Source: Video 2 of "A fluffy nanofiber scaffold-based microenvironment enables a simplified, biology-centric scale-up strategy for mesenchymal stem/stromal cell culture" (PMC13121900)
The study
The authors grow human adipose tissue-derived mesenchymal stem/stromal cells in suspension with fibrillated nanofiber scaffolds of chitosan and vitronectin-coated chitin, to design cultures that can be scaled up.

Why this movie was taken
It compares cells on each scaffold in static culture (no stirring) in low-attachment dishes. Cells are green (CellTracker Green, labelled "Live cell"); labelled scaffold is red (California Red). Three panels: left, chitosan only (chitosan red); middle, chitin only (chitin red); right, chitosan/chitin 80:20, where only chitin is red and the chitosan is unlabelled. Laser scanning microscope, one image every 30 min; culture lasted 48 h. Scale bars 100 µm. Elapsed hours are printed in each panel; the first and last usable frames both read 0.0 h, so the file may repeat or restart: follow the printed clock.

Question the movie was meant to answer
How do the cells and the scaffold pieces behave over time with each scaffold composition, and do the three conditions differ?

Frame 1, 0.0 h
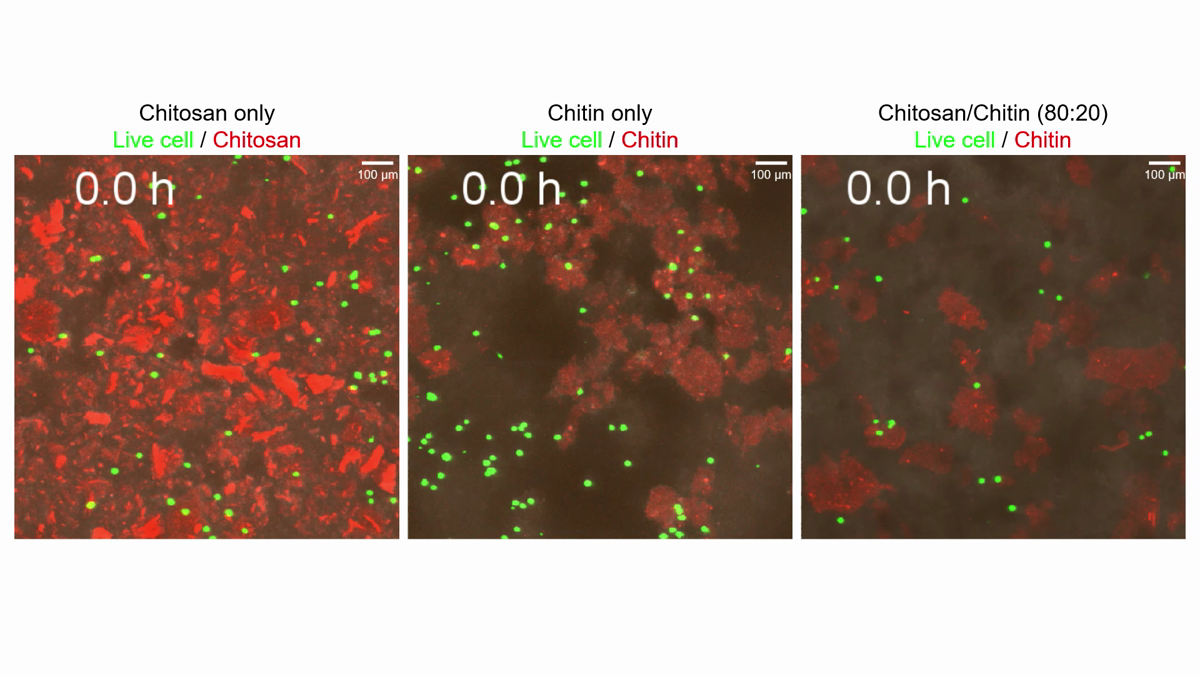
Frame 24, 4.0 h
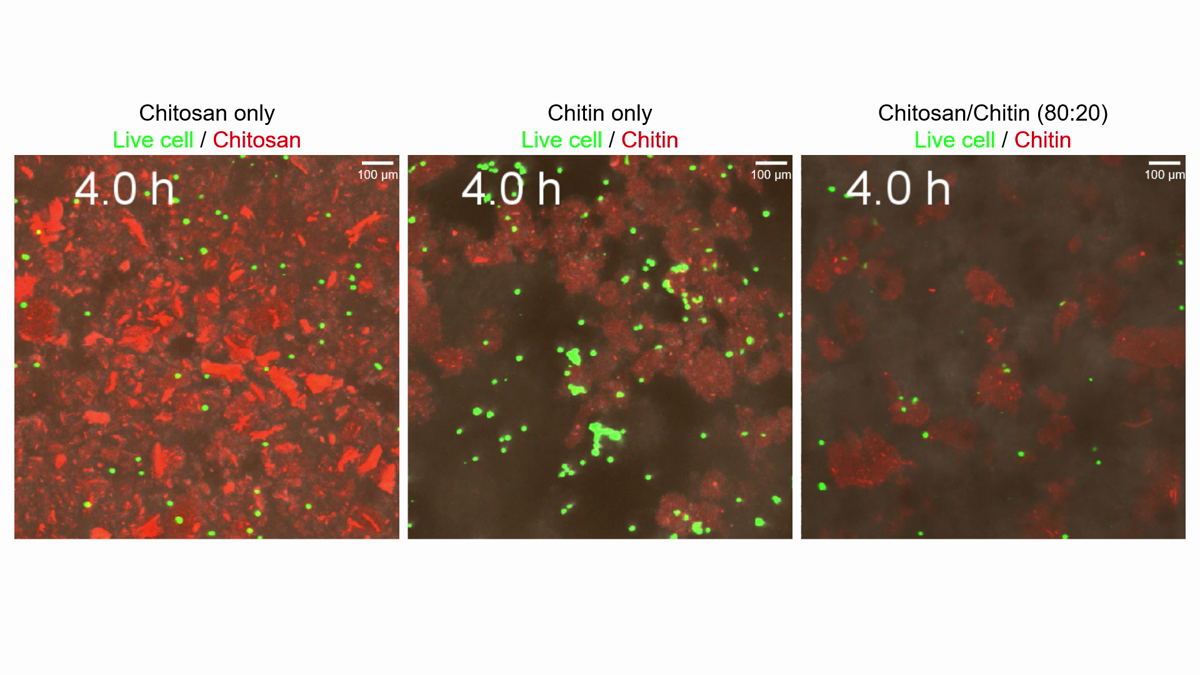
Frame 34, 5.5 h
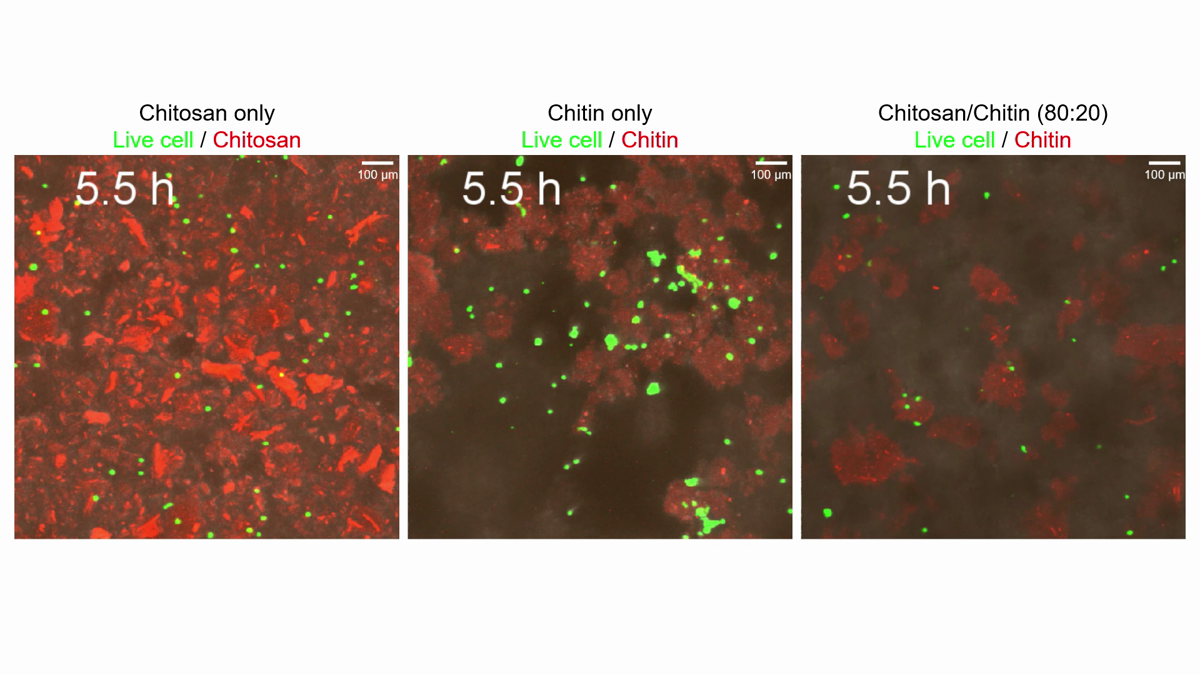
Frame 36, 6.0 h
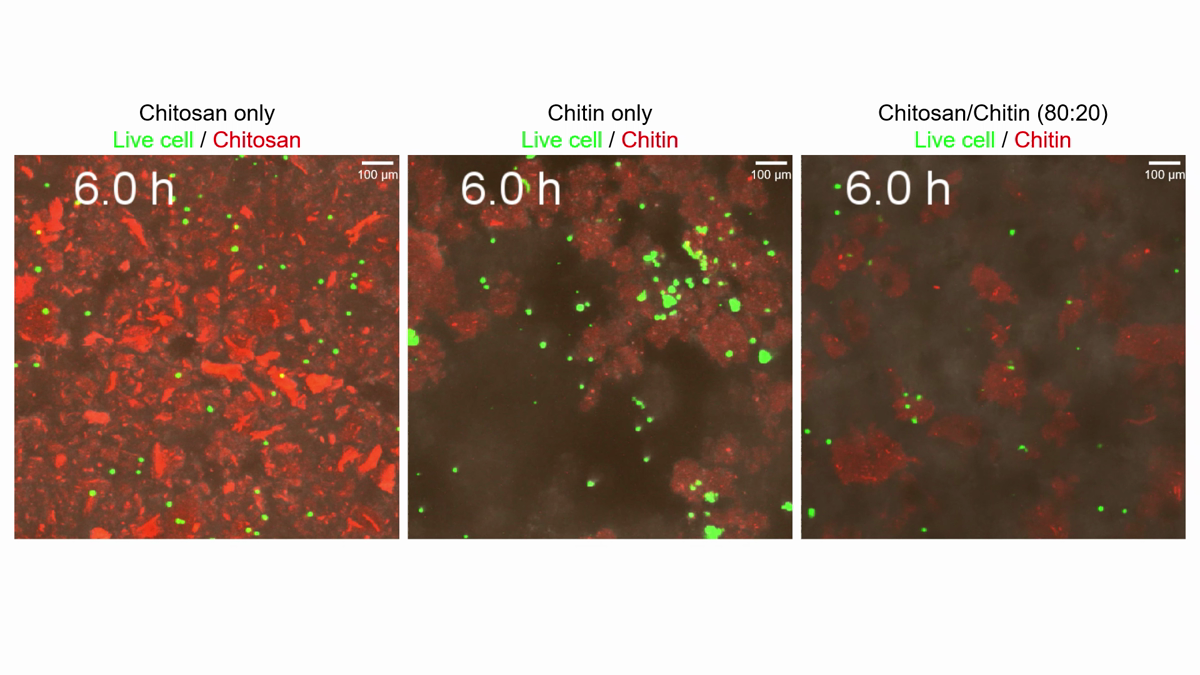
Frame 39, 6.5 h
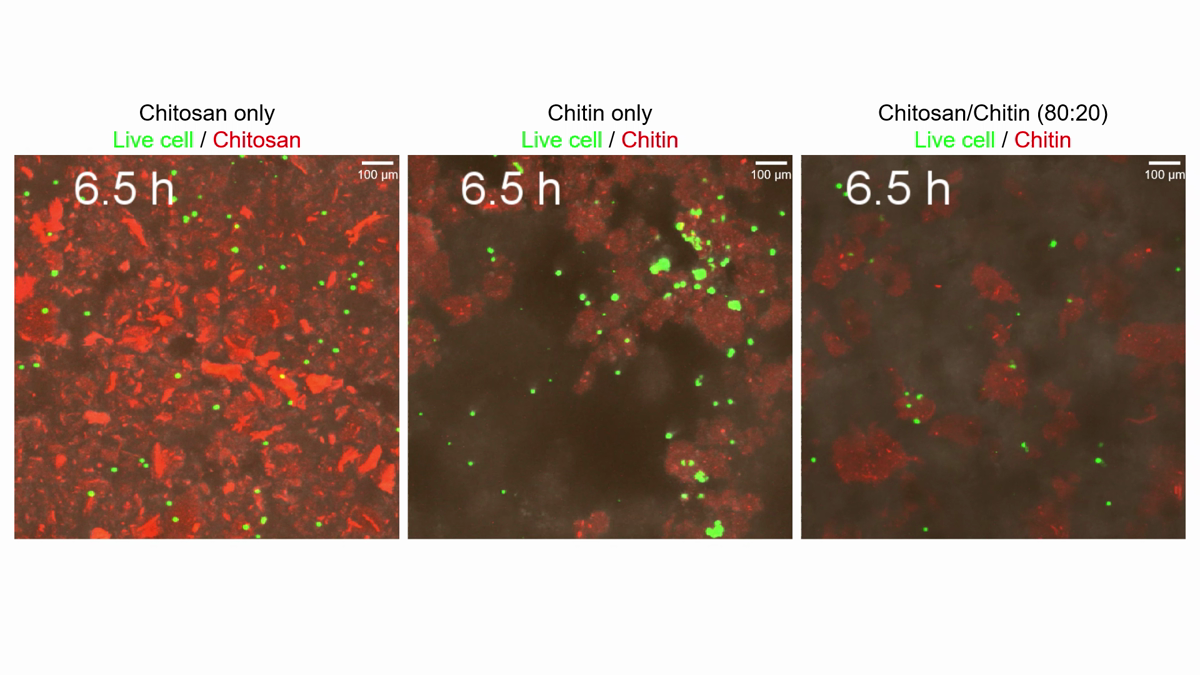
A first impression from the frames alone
Chitosan seems to gain signal in the CellTracker channel while the cells lose theirs. The frames show the chitosan flakes changing from a nearly pure scaffold-label appearance at 0 h to a mixed appearance by the middle of culture. This mixed appearance persists to 72 h and disappears when playback restarts at 0 h. Discrete CellTracker-bright cells become dimmer and fewer over the same period. Cells are known to lose CellTracker-type dyes slowly, and cationic chitosan can bind anionic small molecules. I infer that chitosan may be collecting dye released by live or dying cells. If so, the scaffold is a sink for an anionic small molecule, the loss of cell signal partly reflects dye transfer, and chitosan might also sequester charged nutrients or secreted factors. Display rescaling, loss of the scaffold label or growing autofluorescence could look the same.

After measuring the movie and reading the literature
Chitosan pieces gradually light up in cell-dye channel
In one filmed dish, chitosan scaffold pieces slowly became visible in the green channel meant for living cells while chitin pieces hardly did, and it is not known whether the green is dye leaked from the cells, something from the medium, or a change in the labelled material itself.

The tests that would name the cause (cell-free scaffold, unstained cells, raw or spectral data) are not available, so only the observation is confirmed.

It is clear. In the chitosan-only dish, 24 of 24 fitted flakes gain green, with a time constant near 15 h. Flake green rises from 61 to 81 display units while gaps stay at 64-65 and blue barely moves, so this is not a contrast change. The gain map follows the scaffold (r=0.83; shifted maps at most 0.06) and the panel does not drift. It vanishes when the file restarts at 0 h. This is one field in one movie; the other three cannot test it.

Several measurements go against the proposed story of dye passing from fading cells to chitosan. The gain is 85% complete at 24 h, whereas cells dim mainly after 20 h, though display saturation may hide early loss. Early gain does not follow nearby cells, and rims do not gain first. Residual stain or early efflux, well mixed in the medium, would fit better than release from dying cells, but so would a medium component or growing autofluorescence.

Is the red label itself to blame? Chitin with the same label and display brightness gained little by 24 h, +0.5 against +3.5, although by 68 h a general rise in the chitin panel removes that contrast. In the 80:20 dish, where chitosan is unlabelled, I tracked every elongated, dim, red-negative piece found at the end: 7 of 7 rise, from a median of 0.7 to 8.3, while 40 random positions stay flat. This argues against a label photoproduct as the only cause. It is limited: the pieces were chosen because they were bright late, 2 of 7 appear abruptly, their rise is slower and about 3 times smaller than on labelled flakes, and most unlabelled chitosan never shows. That they are chitosan is inferred from shape and lack of red. A contribution from the label on bright flakes stays possible, since their red is probably saturated.

The source paper's Figure 2B displays the red-to-orange change, but the Results and caption read discuss only cells and chitin agglomeration. The nearest paper I opened shows MSCs losing CellTracker Green over a week without any scaffold; chitosan binding serum protein is also known, and anionic dye binding appears in abstracts. What is left as new is a time course on chitosan in live culture. Its practical value is a caution about green signals on chitosan. Sequestration of nutrients or factors is speculation.

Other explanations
1) Photoproduct or changing crosstalk of California Red on heavily labelled chitosan, about 25%. For: gain rises steeply with red; labelled flakes gain about 3 times more than red-negative pieces; kinetics of the two differ; saturation hides red loss. Against: 7 of 7 red-negative pieces brighten (with selection caveat); red falls slowly while green saturates; static bleed-through would be there at 0 h (r=0.07).
2) Green medium component or adsorbed protein, about 15-20% (inside the 55%). For: no dependence on local cells. Against: serum protein on chitosan films settles by about 4 h (PMC6184651), faster than 15 h, though the geometry differs.
3) Growing chitosan autofluorescence or pH-driven brightening of already bound dye, about 15-20%. Not excluded without a cell-free control.
4) Display rescaling, drift, focus or codec: under 5% for the chitosan-only panel. For the red-negative pieces focus is only partly excluded: red sharpness in that panel rises 0.97 to 1.36 between 2 and 11 h, then 1.56 by 29 h and about flat afterwards, while the scaffold moves about 38 px on each axis.
5) Cells spreading over flakes: unlikely; authors report spherical cells on chitosan, and all 24 flakes gain.

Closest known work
Nearest opened: PMC6593614, human MSCs lose 69% of CellTracker Green signal in 7 days; same cell type and dye, no scaffold uptake in the passages read. PMC6184651 (opened): chitosan films bind serum proteins, equilibrium near 4 h; same material, no dye, faster. PMC13121900 (opened): same data, change visible in Fig 2B, not discussed in what was read. PMC8947357 (opened): same scaffold family with MSCs; nothing on dye uptake in passages read.
Abstract openings only: PMC6724129, PMC8948826, PMC10969881, chitosan materials bind anionic dyes in water treatment; PMC13513441, chitosan-cyclodextrin polymers sorb fluorescein, best at pH 3; PMC5567053, scaffold autofluorescence in cell imaging.
Left as new: the measured time course (about 15 h) of green gain on chitosan during live MSC culture, and its near absence on chitin at 24 h. My searches found no report of tracker dye moving to chitosan; they were few and title/abstract only.

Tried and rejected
Global rescaling: rejected, gaps flat. Drift of the chitosan panel and chance overlap: rejected. Local transfer from nearby cells: no correlation of early gain (0.12) or amplitude (-0.002) with cell density. Rim-first uptake: not seen, rims gain less, perhaps from thickness and blur; the 68 h interior value is missing because the cell mask removed it. Mass balance: integrated flake gain (353,000) exceeds initial in-focus cell signal (228,000), which taken at face value is against the cells as sole source, but saturation and a single optical plane make it unusable. Dye rise in free chitin-panel medium: confounded with grey level. Automatic list of green objects in a check mixed cells and rods; replaced by the criteria and null tracks of a check. Only end-selected pieces were tracked; a cohort chosen early was not.

